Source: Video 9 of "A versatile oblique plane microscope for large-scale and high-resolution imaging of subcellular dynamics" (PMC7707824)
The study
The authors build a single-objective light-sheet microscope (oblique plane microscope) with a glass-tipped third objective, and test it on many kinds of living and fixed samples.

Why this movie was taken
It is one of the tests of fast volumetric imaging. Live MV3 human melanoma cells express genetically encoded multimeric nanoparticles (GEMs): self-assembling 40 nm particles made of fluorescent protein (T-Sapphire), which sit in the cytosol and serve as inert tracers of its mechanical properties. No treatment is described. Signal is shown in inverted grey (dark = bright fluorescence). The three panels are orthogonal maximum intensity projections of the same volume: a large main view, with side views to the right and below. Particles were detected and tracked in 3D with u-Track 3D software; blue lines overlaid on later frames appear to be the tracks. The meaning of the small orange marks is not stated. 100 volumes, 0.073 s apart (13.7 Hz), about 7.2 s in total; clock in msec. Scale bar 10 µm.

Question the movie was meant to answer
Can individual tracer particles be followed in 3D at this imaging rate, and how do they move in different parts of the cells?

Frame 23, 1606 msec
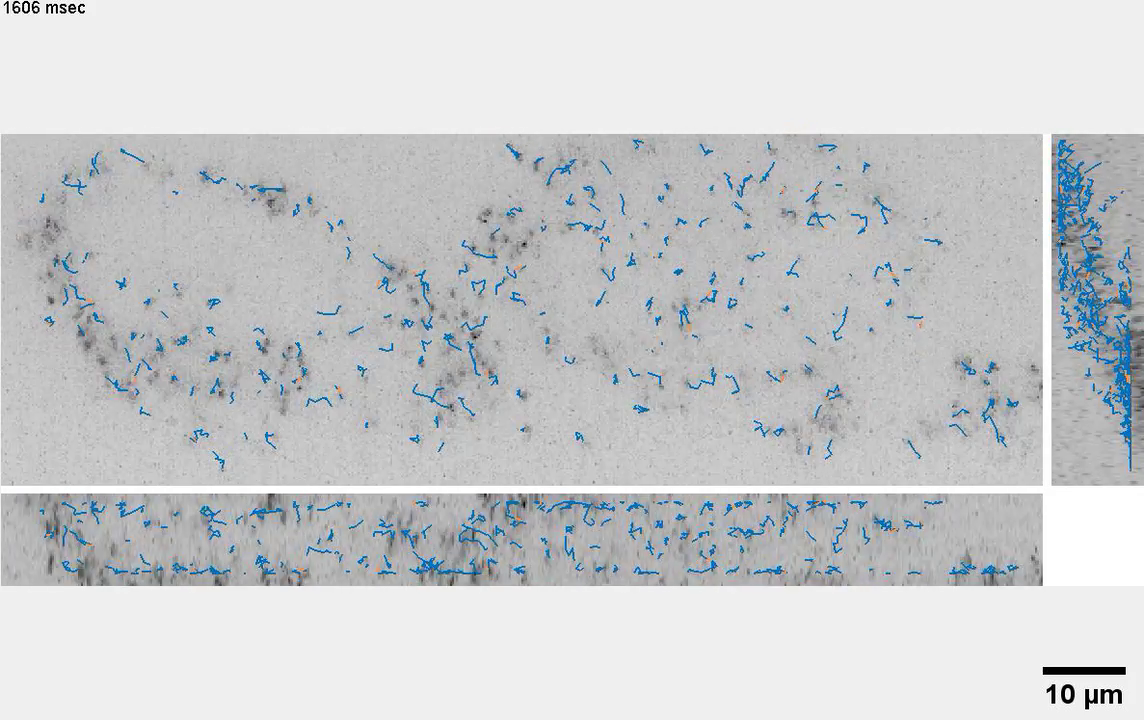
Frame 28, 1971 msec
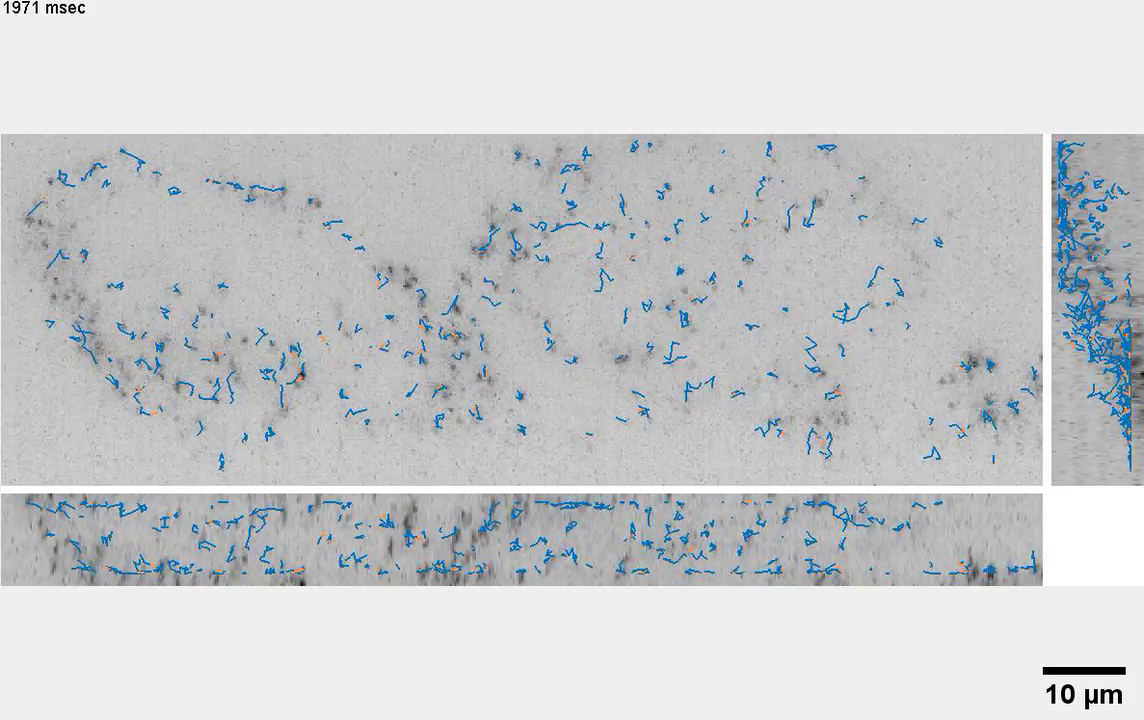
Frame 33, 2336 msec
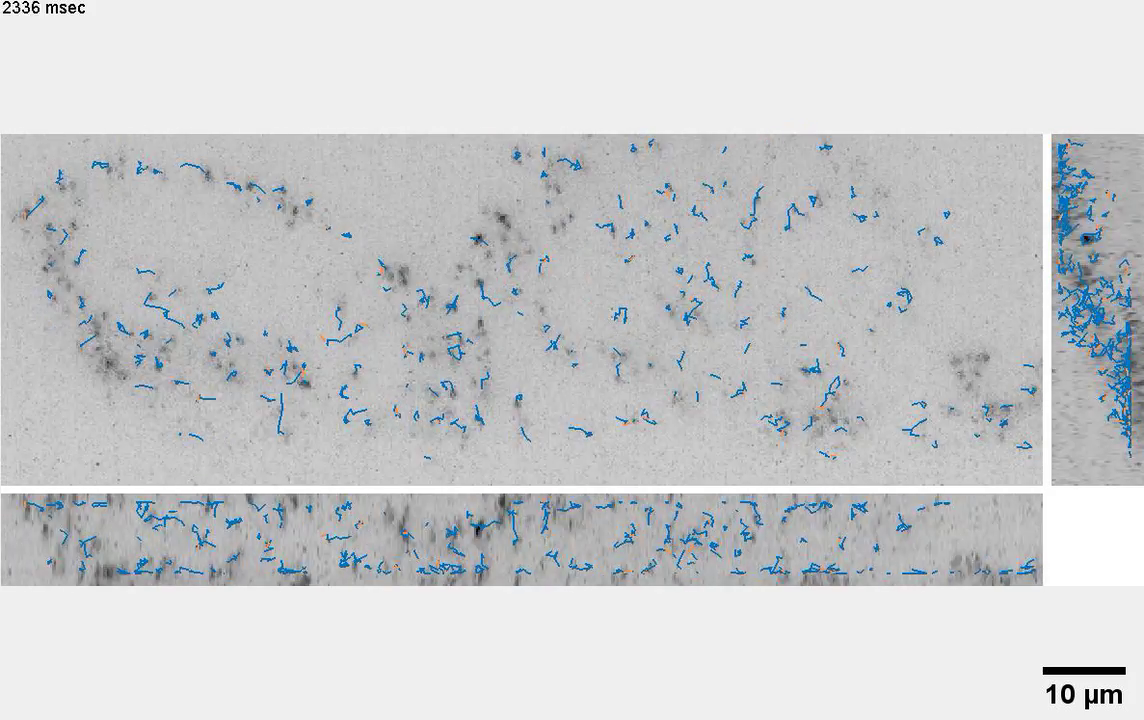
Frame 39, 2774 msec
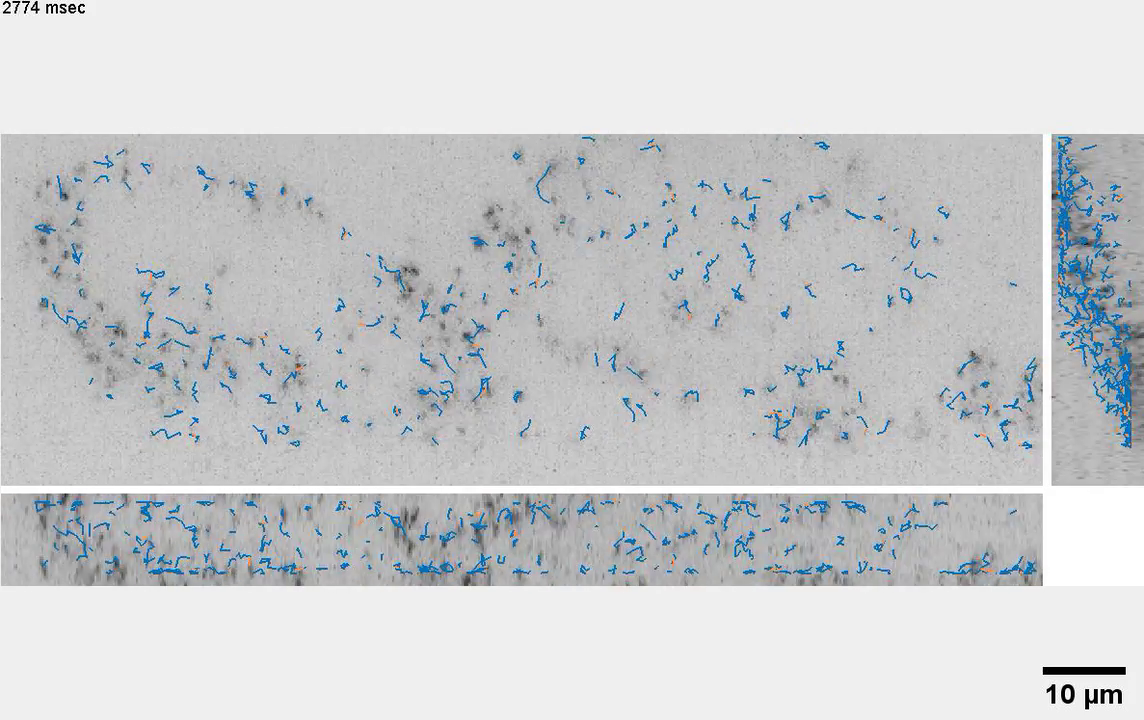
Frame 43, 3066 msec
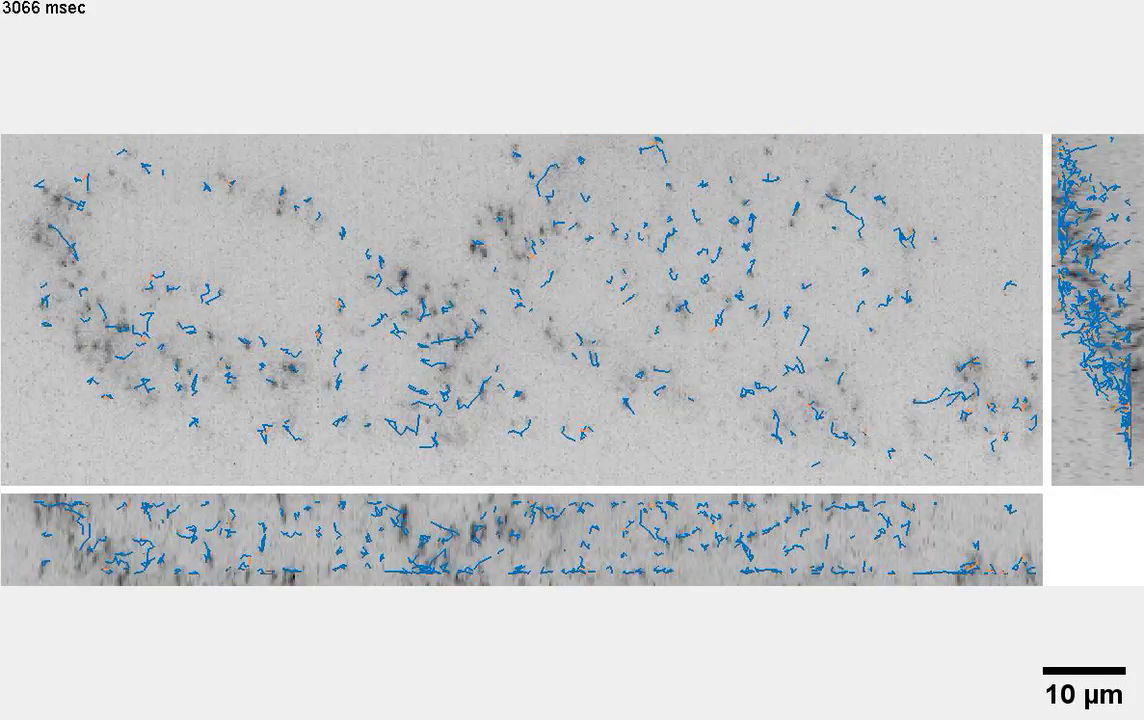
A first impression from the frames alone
A GEM-rich cytosolic patch appears at the cell edge, fills for about 3 s, then partly empties. Seen: almost no GEM signal lies here in the first second. A patch forms from about 1.5 s, is fullest at about 4.4-5.7 s (roughly 100 µm², several times the early signal), and has lost about a third by 6.9 s. Most of it sits at the bottom of the depth, and the far-right patch at the same depth does not brighten in parallel. Its tracks show no inward stream. Inference: local mixing inside a fixed cytosol does not easily explain a filling-and-emptying cycle of seconds. A small bleb or protrusion expanding and retracting, a pressure-driven cytosolic pulse, or cytosol moving in from below the volume could each do it. The same study describes many blebs on MV3 cells. If it is a bleb, inert tracers would be reporting how cytosol enters and leaves it.

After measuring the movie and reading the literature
Tracer-rich cytoplasm doubles at the scan's edge
In one patch of one melanoma cell, in one movie, the fluorescent tracer signal doubled over about 5 seconds and then dropped by a fifth, but the patch lies against the cut end of the imaged volume, so the movie cannot show whether the cell bulged, cytosol flowed, or tracer-rich cytoplasm simply moved into view.

Cause cannot be tested here: there is no membrane marker, no deeper volume, no track in the key planes, and no measurement of shift along the scan axis. What follows rests on one patch, in one cell, in the one GEM movie.

The first reader saw a tracer-rich patch appear at the lower right of the right-hand cell, fill, then partly empty. The rise is real. With track overlay masked, the signal climbs from 8.1 to 16.1 over 5-6 s and ends at 13.0. The brighter controls change by about 10-20%; two dim lower-edge bands change by 28-38%. Of 104 windows the patch gives the two largest changes, though it was chosen after the fact. Lateral drift is below 0.5 µm and no frames repeat.

Details need correction. Total signal doubles; only the bright core grows several-fold, from about 10 to at most 76 µm². The region already held 12-15 spots. The fall is 19% of the signal; the faint footprint reached about 140 µm² and stayed there, with no outward advance of its limit.

The main difficulty is position. The signal lies against the last depth rows. The lower signal boundary slopes at 26-29°, close to the instrument's 30° sheet. I infer light-sheet coordinates, in which the 'bottom of the depth' is the end of the scan, slicing through the cell. Over the whole patch, the last rows brighten before rows 1.5 µm inside (2.48 against 4.23 s) and empty more (0.33 against 0.74 of peak excess kept), as if cytoplasm crossed inward. But each half of the patch shows only part of this order, one half contradicts the rest, and tracks hide much of the inner rows. It is suggestive only. The neck, at the same end face, also brightens late (r 0.62), which argues against a purely local event.

Tracks cannot settle it: virtually none are drawn in the last 11-12 rows, where the patch is brightest.

A single bleb is unlikely. No outline advances or retracts. In Video 5, 335 segmented membrane events were all under 4 µm², typically about 17 s (a rough and biased scale); visible blebs are a few µm. Retraction is described as taking minutes. A cytosolic pulse remains possible: the excess surges and spreads sideways, and seconds-long flows over microns follow imposed stress.

The paper does not report the patch; Fig. 6B is a single still. I judge cytoplasm shifting or thickening across the cut face most likely (50%), then a pulse (22%), bleb (10%), edge or shift artefact (10%) and fluctuation (8%).

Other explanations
1. Pressure-driven cytosol pulse within a fixed outline: about 22%. For: the excess comes in surges (about 2.6, 4.3 and 5.6 s, read from the kymographs) and widens in x from SD 3.2 to 6 µm between 1.8 and 7 s; flows spanning microns and lasting seconds occur in cells under imposed stress. Against: no directed flow measured; no pressure or outline marker.
2. Single bleb filling and retracting: about 10%. For: MV3 cells bleb heavily; a rise of seconds suits bleb expansion. Against: no moving outer edge, and the faint footprint persists. In Video 5, 335 membrane-change events had median area 31 px (0.65 µm²), largest 172 px (3.6 µm²), median duration 32 frames (about 17 s). That scale is rough: the size filter and smoothing favour long events and membrane rings under-state area. Blebs seen by eye are a few µm. A published account gives blebbing in about 10-20 s and retraction once the cortex re-forms within a few minutes. A bleb or its membrane beyond the cut face is not excluded.
3. Diffusive or number fluctuation of few bright particles: about 8%. For: only 12-21 spots in the box, and spot counts rise only about 1.4-fold while signal doubles. Against: brighter control patches range over about 10-20% in the same bins; dim lower-edge bands range over 28-38%, still short of a doubling.
4. Focus, scan-axis shift, or deconvolution/shear edge effect: about 10%. For: the patch touches the volume edge; the neck at that edge also brightens late; scan-axis shift not measured. Against: far-right and left structures at that edge do not double.
The first reader's point that tracks show no inward stream is not a valid test: drawn track pixels drop from 22,718 (row 573) to 96 (row 574), while the panel and the brightest patch signal extend to about row 585.

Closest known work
Nearest opened: PMC7817837 (opened by passages): quantum-dot particles tracked in expanding and retracting DLD1 blebs, with cytoplasmic influx and higher mobility in expansion. Same: inert particles in a locally filling cytosolic region. Differs: identified blebs with visible outlines, another cell line. Left as new: only a 2-fold local GEM change of unknown cause in 1 MV3 cell.
PMC13008352 (opened by passages): imposed deformation or fluid injection gives intracellular flows over microns and seconds; M2 melanoma blebs serve as pressure gauges. Same time and length scale; differs in that the stress is imposed.
PMC5709380 (opened by passages): blebbing about 10-20 s; retraction after cortex re-formation within a few minutes. Timescale test.
PMC13083957 (opened by passages): fluid influx and osmotic complexes in expanding blebs; no tracer patch in those passages.
PMC7707824 (source, opened): same movie; patch not reported.
PMC10027447, PMC11245105 (search listing only, not opened): GEM diffusion and GEM development.

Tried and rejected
Lateral drift, global display rescaling and frozen frames: rejected as causes. Supply from neighbouring imaged cytoplasm: the left neighbour and rest of the right cell fall (28.2 to 23.1 and 103.2 to 89.1), but mostly before the patch peaks and along with a panel-wide decline, so mass balance is not decisive. Depth-lag analysis: the code recovers a synthetic 8-frame lag and gives 8 in the whole patch, but 4 and 10 in its halves, and -20 to +20 elsewhere; suggestive only. YZ-panel confirmation failed: missing values from overlay, noisy last columns. Drawn tracks for flow direction: unusable because they exclude the last rows. Literature search for a u-track 3D paper using these data: nothing relevant. Not run: direct scan-axis registration.

